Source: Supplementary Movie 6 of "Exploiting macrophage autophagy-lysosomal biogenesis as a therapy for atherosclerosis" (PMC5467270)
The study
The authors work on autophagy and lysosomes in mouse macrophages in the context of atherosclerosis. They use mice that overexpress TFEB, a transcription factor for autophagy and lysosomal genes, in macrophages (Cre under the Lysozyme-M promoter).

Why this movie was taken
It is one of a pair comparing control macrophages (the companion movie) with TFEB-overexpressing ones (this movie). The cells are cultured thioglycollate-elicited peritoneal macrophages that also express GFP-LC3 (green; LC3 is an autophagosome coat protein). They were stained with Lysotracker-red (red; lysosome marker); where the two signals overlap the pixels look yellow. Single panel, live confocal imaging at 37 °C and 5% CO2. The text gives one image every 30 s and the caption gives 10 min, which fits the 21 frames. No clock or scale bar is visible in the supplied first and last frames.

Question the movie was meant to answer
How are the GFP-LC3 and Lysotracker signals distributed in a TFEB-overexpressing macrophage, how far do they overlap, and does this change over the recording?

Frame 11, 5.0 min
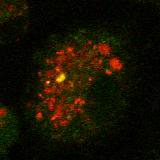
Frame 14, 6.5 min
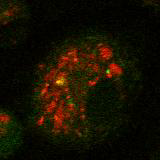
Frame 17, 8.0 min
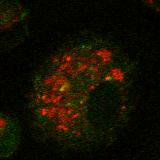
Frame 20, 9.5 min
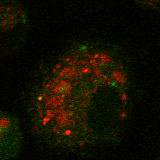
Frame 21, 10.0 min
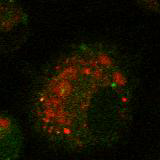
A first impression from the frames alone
A compact LC3/Lysotracker body becomes a broad acidic compartment holding a shrinking LC3 core. Seen: to about 5.0 min both markers fill one compact bright body. At 5.5 min a Lysotracker-rich cap lies against one side. GFP then weakens, and from about 7.0 min a rounded Lysotracker halo, wider than the original body, surrounds a small elongated GFP-LC3 core that changes orientation (8.0, 8.5, 10.0 min). Known: acid quenches GFP, and inner-membrane LC3 is degraded after fusion. Inference: this order could be late lysosome fusion with a long-lived LC3 body, swelling into an autolysosome, and inside-out loss of GFP around a resistant core. It is the best candidate for fusion or digestion in the movie, and it is slow. Alternatives are a lysosome cluster closing around the body, the body sinking below focus so that it blurs over other lysosomes, or autofluorescent cargo.

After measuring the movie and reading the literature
Bright double-labelled body fades into a dim halo
In one TFEB-overexpressing macrophage, one compact body carrying both the LC3 and the acid-dye signals loses both while a wider, dimmer acid-dye patch appears around it; a single-plane movie cannot tell digestion from the body slipping out of focus, which I think slightly more likely than all other causes together or about equal to them.

The cause cannot be tested here: one body, in one cell, in one optical plane. The first reader saw a compact body carrying GFP-LC3 and Lysotracker turn into a broad red patch around a small green core, and suggested late lysosome fusion with loss of GFP from outside in. The change in the pixels is real. The mechanism is open.

For nine frames the body is steady, at 51-56 pixels of strong overlap. It falls to 25-30 pixels in frames 14-16 and 2-7 pixels from frame 17. From frame 13 a red annulus stands out, mainly because it holds its level while its surroundings fade. No comparison position changed as much in contrast, though I picked the body knowing its fate. The early cap is visible, but its size lies within the range of earlier frames.

Digestion should quench GFP while red persists. Whether it does depends on what is subtracted. Above the halo, green and red fall together: 0.65 and 0.73 of their starting values in frames 14-16. Above a background outside the halo, green leads: 0.65 against 0.93. Unsaturated pixels agree with the second reading. Overlaid halo red and early clipping of red could both produce that lead, so it neither proves nor excludes digestion. Later both colours are low by every measure. From frame 16 to 17 both halve or worse within 30 seconds.

That joint jump makes loss from the focal plane the likeliest single account, at about 45%. My first support for it was too strong. Two distant red bodies, corrected for bleaching, hold up through frame 17 and dim only afterwards. A nearby yellow spot is still bright at the end, and the nucleus shows no focus trend. Only local movement of this body remains plausible. The core's nearness to the halo peak favours a single compartment. Fusion with swelling gets about 30%, autofluorescent cargo about 15%, clustering without fusion about 10%. Acid dye did not arrive late: red was saturated in the body from frame 1.

The one comparable control movie has no such body (0 of 1), which says nothing about TFEB. The paper prints these frames in Supplementary Fig. 2g, where the late rounded patch is visible, and reports only pooled co-localisation. The nearest paper opened, PMC8732932, already describes acid quenching and delayed acidification of autolysosomes. If real, only this geometry and timing would be new. 'Artefact' is my likeliest label, not a demonstrated one.

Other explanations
1. Fusion with swelling and acid loss of GFP around a remnant: about 30%. For: halo exceeds bleaching and is near-concentric; GFP leads red in frames 13-16 with the outer background; red summed within 9 px stays about 10,000 while green falls from about 9,000 to 1,700. Against: the body was already Lysotracker-saturated with full GFP for over 5 min, so acid dye did not arrive late; measured above the halo, red and green fall together through frame 16; core red then collapses too. If halo red is simply added over the core, the outer background inflates R/G; clipping of early red also makes R/G seem to rise. Neither can be separated here.
2. Broadly autofluorescent cargo or bleed-through, moving or bleaching: about 15%; can combine with the best explanation. For: channels correlate at 0.82-0.96 in frames 1-17; lipofuscin-like material in microglial lysosomes is seen with several lasers. Against: untested without reporter-free cells; two labels on one body would also correlate; R/G is not strictly constant.
3. Lysosomes closing around the body without fusing: about 10%. For: the halo is patchy. Against: does not explain the fall of core red.
Whole-field bleaching alone: rejected as sufficient. Mean red fell by about 28% and green by about 20%, against about 75% GFP loss above background.

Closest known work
Nearest: PMC8732932 (opened, passages). Same: LC3-positive vesicles whose GFP is quenched by acid, and LAMP1-positive vesicles still holding GFP, read as 'delayed acidification of the autolysosome lumen', with time-lapse. Differs: tandem tag, HEK293T cells and astrocytes, transport rather than a core within a halo. Left as new, if real: the core-in-halo geometry and its 2-3 min timing in one macrophage body.
PMC5467270 (source, passages and figures opened): same movie, pooled co-localisation only.
PMC7822940 (opened, passages): LC3 on entotic vacuoles followed by falling pH; whole-cell cargo, hours rather than minutes.
PMC3901117 (opened, passages): review; inner-membrane LC3-II is retained then degraded after fusion, and LC3 also marks phagosomes.
PMC10624656 (opened, passages): lipofuscin-like autofluorescence in microglial lysosomes confounds confocal images; brain tissue. Supports rival 2.
Searches showed no title or opening describing this sequence; only 7 searches.

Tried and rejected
Claim from my first draft withdrawn: 'no selective GFP loss'. It held only with the halo as background; with outer background and with unsaturated pixels R/G rises about 1.3-1.5-fold in frames 13-16. Claim withdrawn: two reference bodies support a focus shift during the fade. After bleach correction they drop only from frame 18 or 19.
Rejected: bleaching as sufficient; late arrival of acid dye; uniform focus loss; repeated or spliced frames, since frame differences run smoothly from 8.2 to 5.4.
Not used: cell-area and centroid tracking, unstable late; the neighbour spot's identity across frames 15-16 is uncertain. Falling sharpness may reflect dimming alone.

